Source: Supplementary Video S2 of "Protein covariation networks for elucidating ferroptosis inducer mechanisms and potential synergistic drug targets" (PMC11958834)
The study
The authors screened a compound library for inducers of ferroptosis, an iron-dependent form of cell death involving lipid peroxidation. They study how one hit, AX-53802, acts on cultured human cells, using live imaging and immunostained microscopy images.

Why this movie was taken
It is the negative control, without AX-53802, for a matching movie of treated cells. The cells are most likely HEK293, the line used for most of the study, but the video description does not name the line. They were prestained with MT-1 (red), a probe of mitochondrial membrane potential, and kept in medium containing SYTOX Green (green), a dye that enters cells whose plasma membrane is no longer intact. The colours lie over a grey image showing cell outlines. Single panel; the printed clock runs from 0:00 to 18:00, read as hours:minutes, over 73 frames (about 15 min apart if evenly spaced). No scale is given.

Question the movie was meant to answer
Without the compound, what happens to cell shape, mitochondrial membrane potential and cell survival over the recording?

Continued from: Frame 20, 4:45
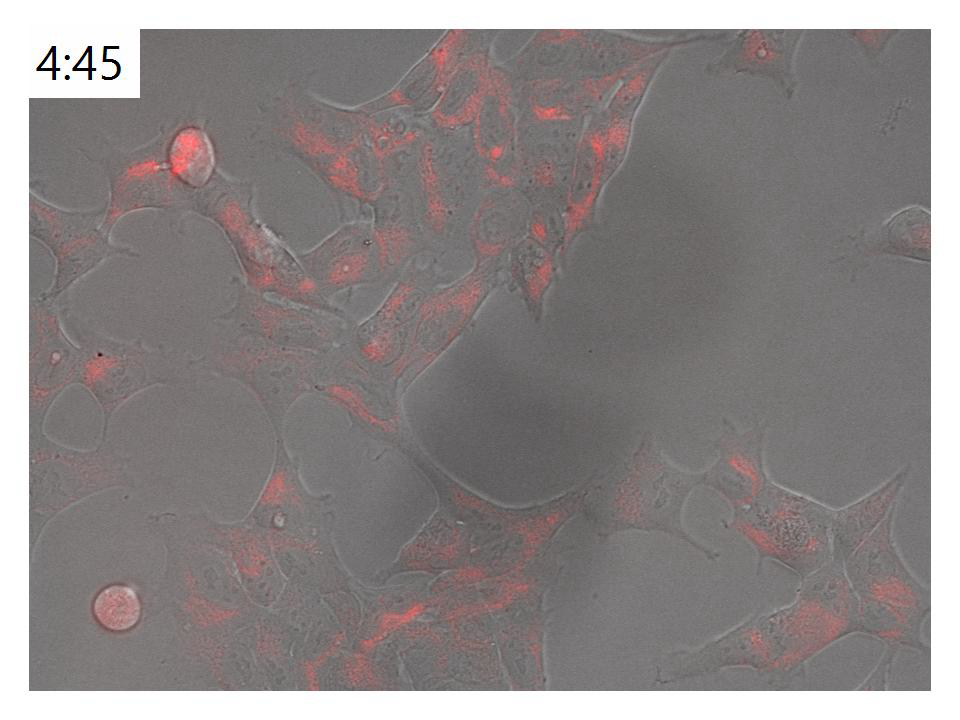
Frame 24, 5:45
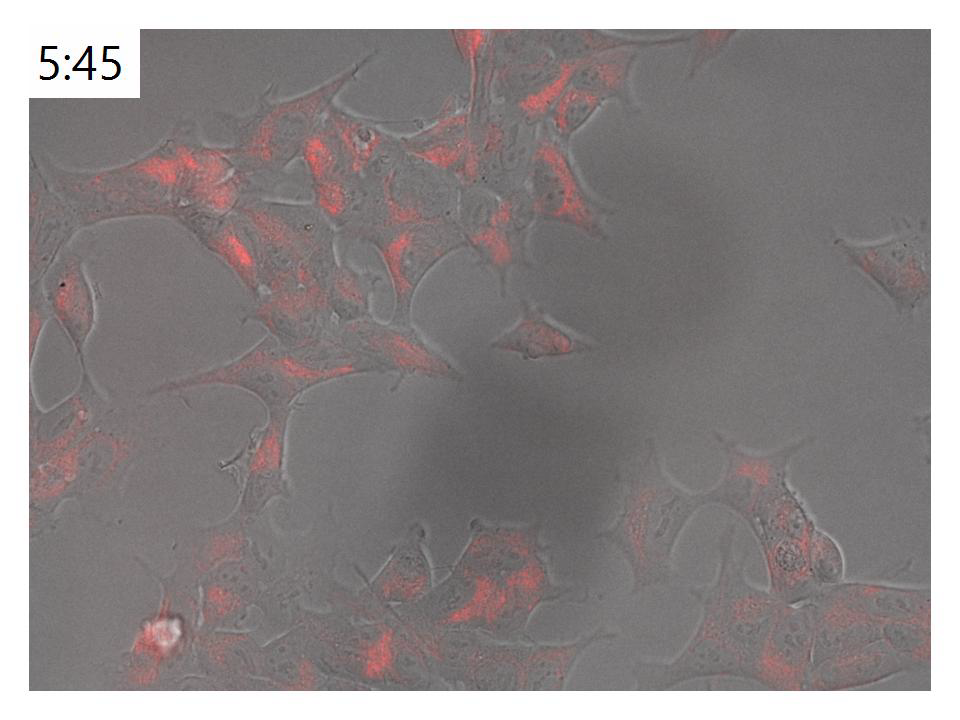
The two cells that had rounded were in mitosis, and both have now divided, which settles the earlier doubt about detachment. The lower-left sphere stayed round for about 15 minutes, then split into two lobes; one daughter has apparently flattened with bright MT-1 while its sister remains compact and blebbed. At the cord's left end, the cell became fully spherical, elongated, then showed a clear cleavage line between two MT-1-containing lobes. Fifteen minutes later these were flattening into the cord, so readhesion varies in speed between daughters.

A cell at the wedge's tip broke away as a heavily blebbed body, blebbed again when rounded, then spread into a spindle that keeps MT-1. Its recovery suggests adhesion loss with cortical contraction rather than apoptosis.

Neighbours enclosed the bay beside the cord and are narrowing it. The strand to the lower colony lasted until 5:30, then disappeared, probably by snapping under tension; the lower edge has since drawn into domes. No cell visibly takes up SYTOX.

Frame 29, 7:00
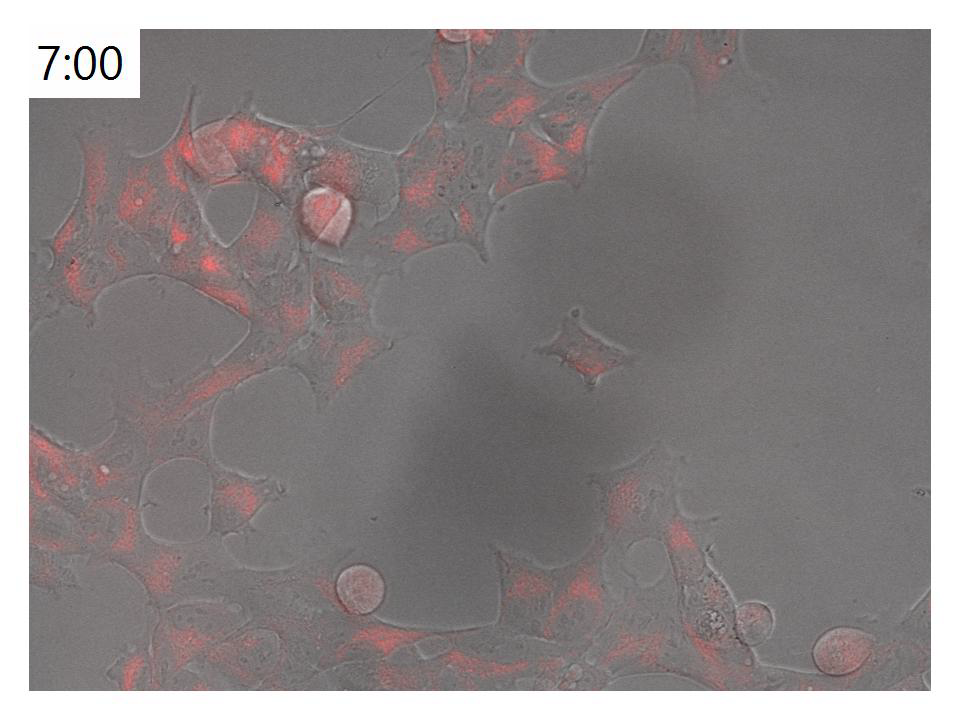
The culture keeps proliferating and remodelling with both barriers intact. A cell in the upper cord lost its spread shape over about half an hour, with MT-1 dispersed through its enlarging dome, which suits mitotic entry. A straight boundary now crosses this cell, but its outline has no furrow and the line runs on beyond it, so this is more likely a neighbour's overlapping edge than cleavage. Near the lower gap, another cell has rounded gradually into a smooth sphere, and a third at the lower right is oval; both may be entering mitosis, but neither has cleaved.

Farther left in the cord, slits between cells opened into a small bare hole as a neighbour domed up beside it, suggesting that contraction pulled weak junctions apart. Elsewhere, the left arm spread into a broad bridge to the left-hand cells.

The detached spindle cell met a thin process from the cord by 6:00, lost that contact, and blebbed heavily for about half an hour, then respread with MT-1 retained. This second recovery strengthens the adhesion-loss explanation over apoptosis. MT-1 per cell area has stayed level since about 3:00 despite several divisions, which argues against a continuing loss of potential. No cell visibly takes up SYTOX.

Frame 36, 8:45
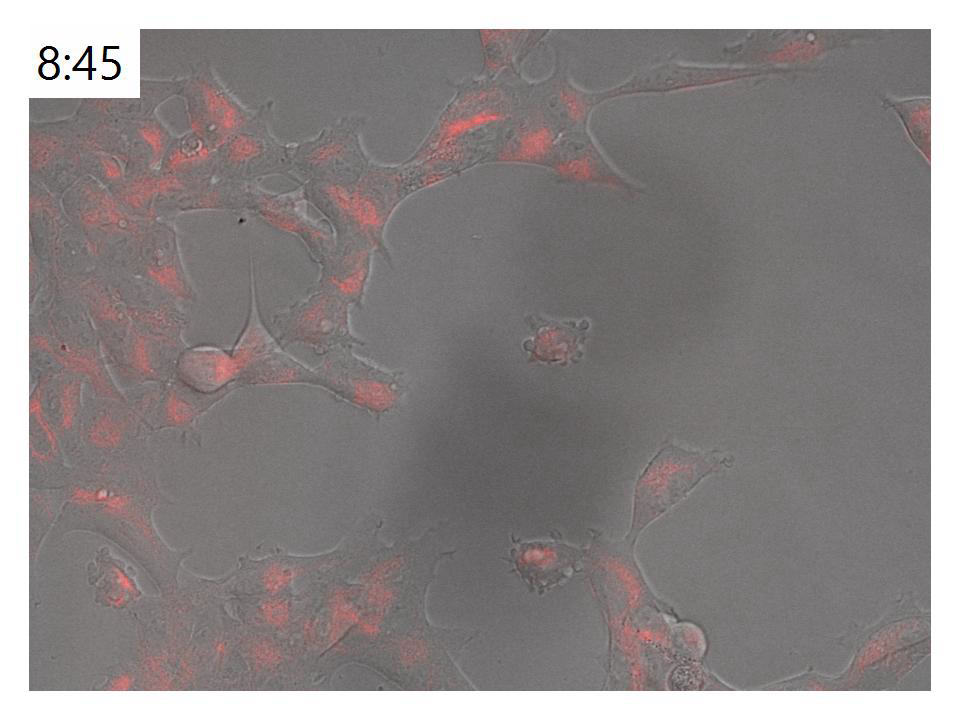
The cells are completing a burst of at least six mitoses, and the new cells help fill bare substrate. The upper-cord cell stayed a smooth sphere until at least 7:30. An oval cell touching it was crossed at 7:15 by a pale, MT-1-poor band, probably its chromosome plate. By 7:45 both had become one cluster of blebbing lobes, which then flattened. The domed cell by the small hole became blebbing lobes by 7:30, and a rounded cell beside it split by 8:00. The lower-gap sphere also formed paired lobes by 8:00, while the lower-right oval had split by 7:15. At the lower rim of the widening hole, a tethered sphere divided by 8:15; one daughter has spread along the line of its retraction fibre, as daughters do in other cells [PMC7614879], while its sister is still domed.

Left-hand cells closed the gap below the upper colony. The lone cell keeps alternating between spreading and blebbing, and another blebbing cell has separated from the lower colony; both retain MT-1. At the lower right, a dark granular body lies within a cell whose MT-1 surrounds it, so it is probably a vacuole, engulfed debris or an altered nucleus rather than a cell that has lost its potential. No cell visibly takes up SYTOX.

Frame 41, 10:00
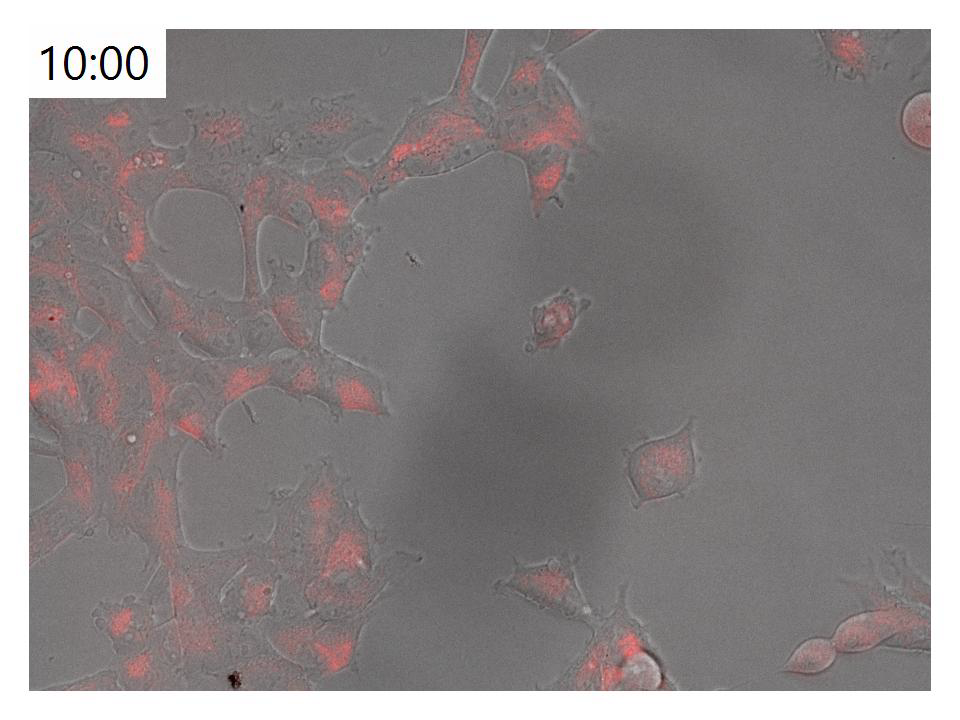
Cells are extending new bridges as older links fail, and both barriers hold. The domed sister at the hole's lower rim had flattened by 9:00, so both daughters readhered. A protrusion then rose from this rim near the fading retraction fibre and reached the opposite side by about 9:30. It is now a narrow, concave-sided strap dividing the hole. MT-1 along its base shows that mitochondria-bearing cytoplasm followed; actin-driven extension and then actomyosin tension would explain this sequence.

Elsewhere, the long upper-right process moved to the edge of view by 9:00, and its middle was out of sight by 9:15, so whether it broke is unknown. The triangular cell was drawn out on its thread, lost it by 9:30, then became a compact diamond with dispersed MT-1. The lone cell spread at 9:30 but blebbed again within 15 minutes; the other blebbing cell flattened against the lower-right group.

At the right edge, a cell has stayed spherical since 9:15, probably in mitosis. A lower-right oval now has two unequal lobes, suggesting cytokinesis, though overlap is possible. A pale sphere persists nearby, perched above MT-1-rich neighbours and out of focus, so its weak MT-1 does not show that it is failing. No cell visibly takes up SYTOX.

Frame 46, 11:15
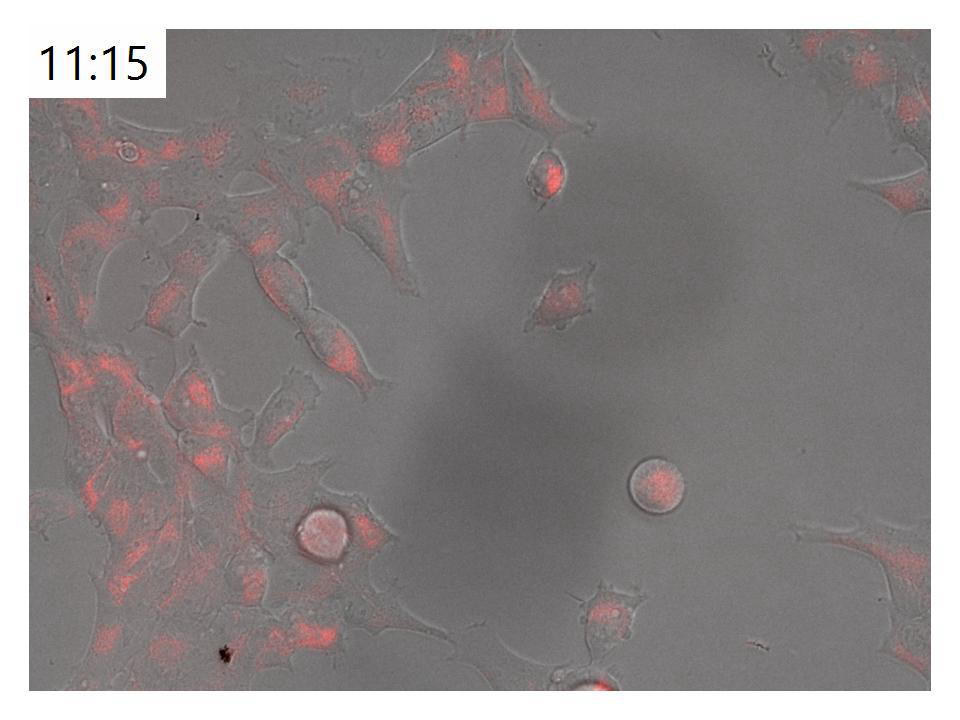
Tension is now opening the cord network while more cells enter and leave mitosis. The strap across the hole widened, but the hole's lower rim thinned and came apart. By 11:15 the strap's cells hang from the upper cord with a free, spiky lower end, and the adjacent side is a chain of two spindle cells. Actomyosin pull probably exceeded junction strength. One cell freed from the lower cord blebbed at 11:00, then elongated and flattened by 11:15, again favouring adhesion loss over apoptosis. The MT-1-rich cell below the upper-right cord has just detached.

A domed cell in the lower colony became a smooth sphere by 11:00, with MT-1 throughout. The isolated diamond cell fluctuated in shape before rounding at 11:15. Both are probably entering mitosis, without visible chromosomes.

The right-edge sphere became irregular and blebbed, then gave way to a flat, tapered cell; division is likely but partly out of view. The lower-right lobes blebbed and respread, supporting cytokinesis. No cell visibly takes up SYTOX.

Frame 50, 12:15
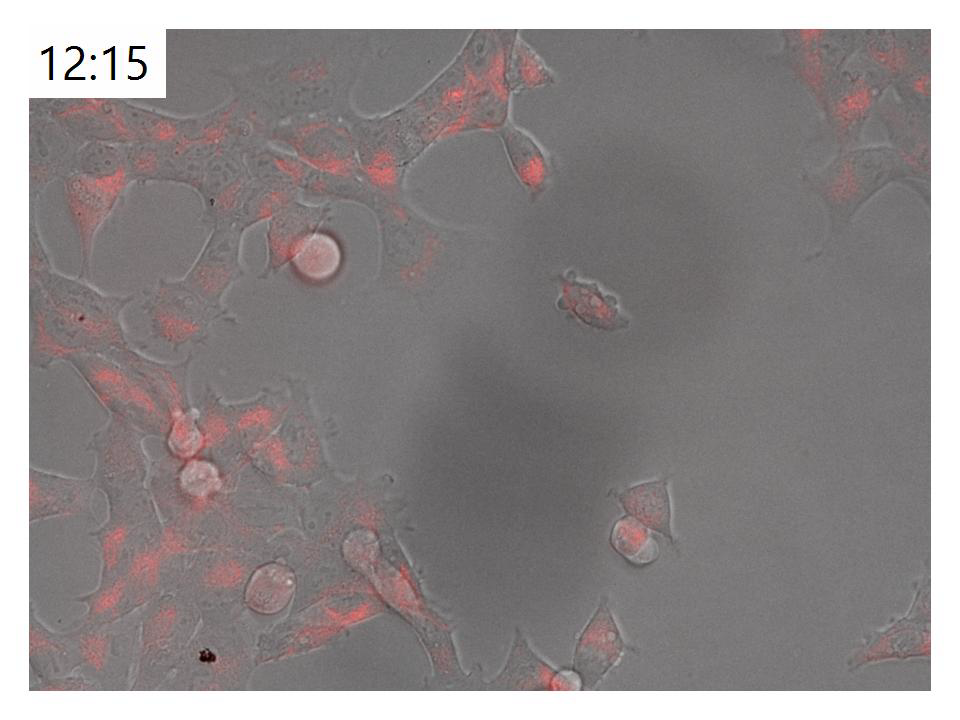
The colony is producing another burst of divisions, and both suspected mitotic cells have now cleaved. The isolated sphere stayed round until 11:45, split by 12:00 into two equal lobes that both hold MT-1, and one daughter is already spreading into a pointed shape. A faint pale band crossed this sphere at 11:30, roughly at right angles to the later division axis, as a chromosome plate would. Its recovery without neighbours suggests readhesion depends mainly on the substrate. The lower-colony sphere became a blebbing body by 11:45, then a round lobe beside an elongating partner.

A central colony cell ran through the whole sequence. It pulled in taut corners at 11:30, was spherical by 12:00, and is now two blebbing lobes, so rounding and cleavage took under an hour. The chain's lower spindle cell rounded within 15 minutes and remains spherical. A faint line across it continues into a neighbour's margin, so it is probably an overlapping edge rather than a chromosome plate. A further lower-colony cell is doming.

The MT-1-rich cell that detached below the cord has reattached as a spindle, so its adhesion loss was reversible. No cell visibly takes up SYTOX.

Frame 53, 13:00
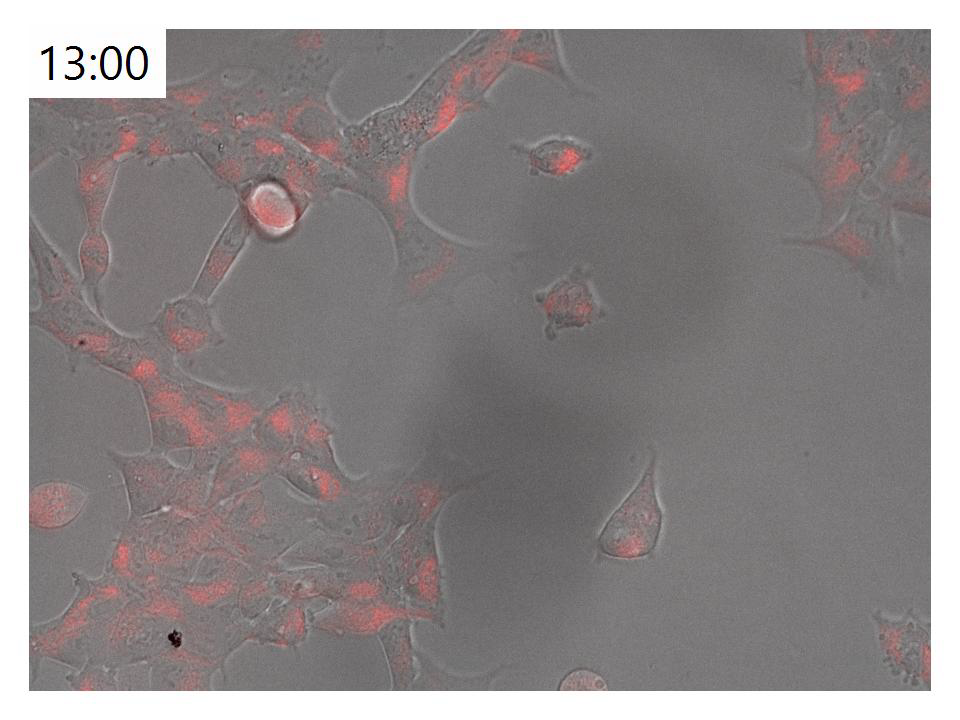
Another wave of divisions is finishing, although two daughter pairs are now hard to tell apart. The chain's sphere stayed round through 12:30 and furrowed into two MT-1-containing lobes by 12:45, confirming mitosis. It now appears as one oval. The daughters probably overlap, but furrow regression is possible. The isolated pair flattened together, then became a single teardrop outline, with the same ambiguity. The central colony daughters had flattened by 12:30. The domed lower-colony cell had become two rounded lobes by then, and these have since respread. Round cells at the left and bottom edges may be entering mitosis.

The strap cell across the hole lost its thread and drew up into a dome by 12:45, then reached the lower rim again within 15 minutes, so recoil did not stop it protruding. The MT-1-rich spindle below the cord detached again and has become a spiky, isolated cell. One upper-cord segment has turned granular with little MT-1, from surface blebbing or possibly stress. No cell visibly takes up SYTOX.

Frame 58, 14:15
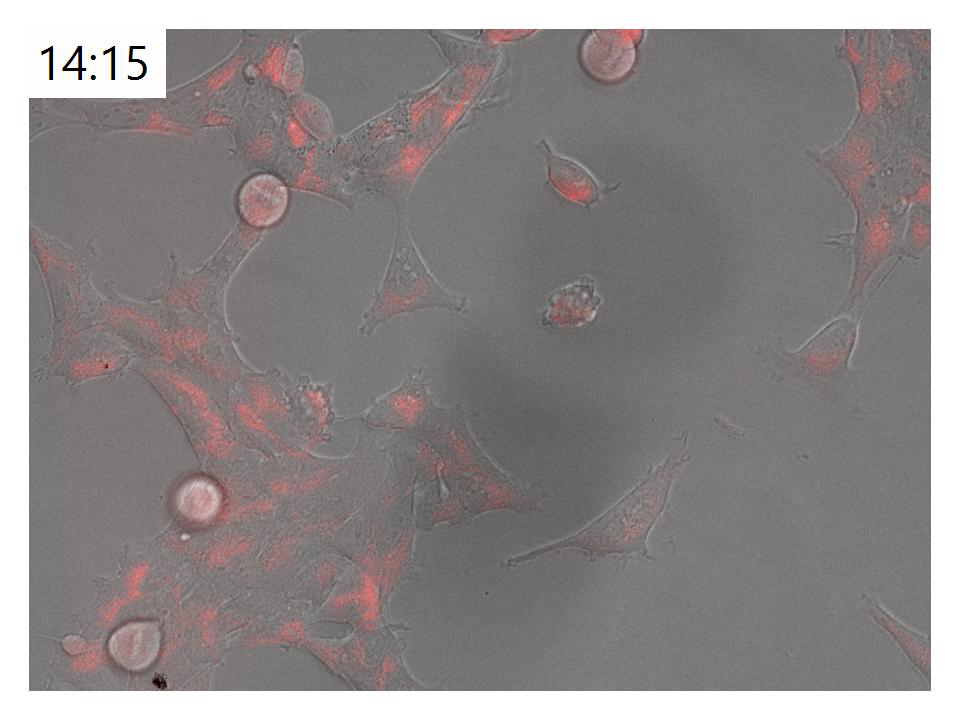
The culture is still cycling and remodelling with both barriers intact. The left-edge cell became a sphere by 13:15 and has stayed round for an hour, longer than most earlier cells. A pale band crossed it from 13:15 to 13:45, perhaps its chromosome plate, so a slow metaphase is plausible. A lower-left cell rounded from a teardrop within 15 minutes, and an upper-cord oval gave way to two adjacent ovals by 14:15, probably a division.

In the chain, the dividing pair's site held a domed body from 13:15, larger than either lobe had been. It narrowed to an oval and became near-spherical by 14:00, with an MT-1-poor band across its middle that suits a chromosome plate. A daughter would not normally reach metaphase so soon, so this is probably a neighbour that rounded as the daughters flattened, though overlap hides which cell is which. The isolated teardrop has spread into one long, tapered cell; no sister has reappeared, making furrow regression more likely but unproven.

The strap thinned to a thread by 13:15 and its body withdrew into the upper cord, while a triangular cell pulled away below that cord's right end on a thin stalk. The two lone cells still alternate between compact, blebbing and more spread shapes, and both retain MT-1. No cell visibly takes up SYTOX.

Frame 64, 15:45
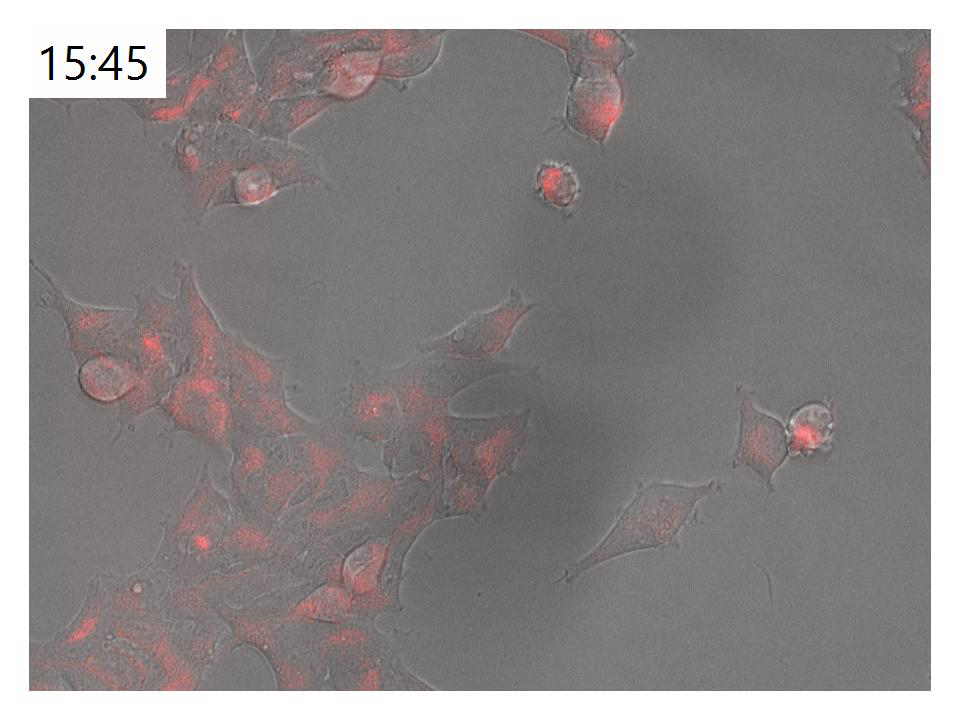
The culture releases a near-synchronous burst of divisions. Four spheres, in the chain, at the left, at the lower left and at the top edge, all became paired or lobed bodies by 14:30. The left-hand cell's long rounding therefore ended in division, supporting a slow metaphase. Its daughters, and those of the chain cell, parted across the pale band seen earlier in each, as expected if that band was the chromosome plate. Most of these daughters then readhered within about an hour, keeping MT-1. A fifth cell near the lower colony's edge domed by 15:00 and formed two lobes by 15:30, probably another cytokinesis. A new sphere at the left and a domed upper-cord cell may be entering mitosis.

The chain snapped between 15:00 and 15:15. Its lower daughter apparently recoiled to the upper cord and remains a compact round body, so its recovery is unsettled.

Migration reconnects other cells: the triangular cell lost its stalk by 14:45, blebbed and joined the central colony, as did one lone cell, while the MT-1-rich lone cell rounded and blebbed again. At the right, a stretched link broke by 15:45, leaving a blebbing MT-1-rich body against its neighbour, probably elastic recoil. No cell visibly takes up SYTOX.

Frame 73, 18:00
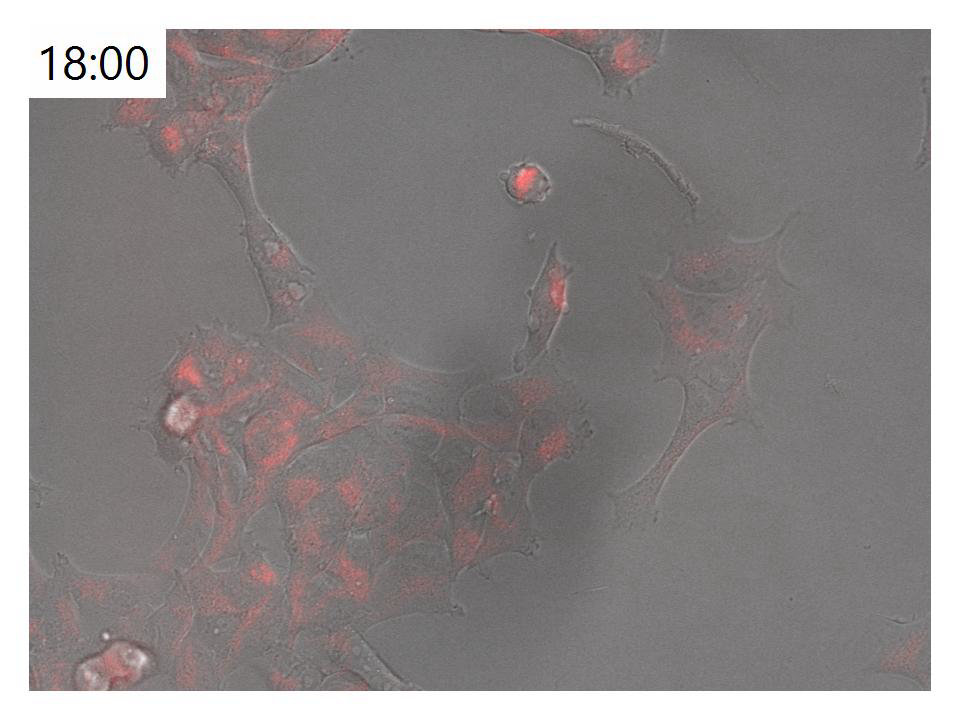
The control culture ends still dividing, moving and excluding SYTOX. The left-hand sphere became an oval with a bleb by 16:30 and two round lobes by 16:45, confirming mitosis. One daughter then blebbed and spread, but its sister is still compact more than an hour later, so slow readhesion or stress remains possible. At the lower left, paired lobes with MT-1 between them suggest another cytokinesis.

The compact cell that recoiled to the upper cord had apparently flattened by 16:30, so recoil did not kill it. A cell from this cord then moved down on a narrowing stalk and bridged to the central colony by 18:00. That colony tore open by 17:00, and cells appear to have covered the hole by the end.

The MT-1-rich lone cell has stayed compact and mostly blebbing since 15:45 without spreading flat, yet its MT-1 patch persists. A cell at the colony's tip rounded and blebbed at 17:15, came loose and is now a spindle. At the right, the blebbing body respread, then joined two neighbours in a migrating group; its long tail had separated from the cell body by 17:30 and was gone by 17:45. This group's MT-1 looks fainter, probably through flattening, since MT-1 per cell area held steady across the field. Across 18 hours, no visible cell showed clear SYTOX uptake, though cells that left view cannot be judged.

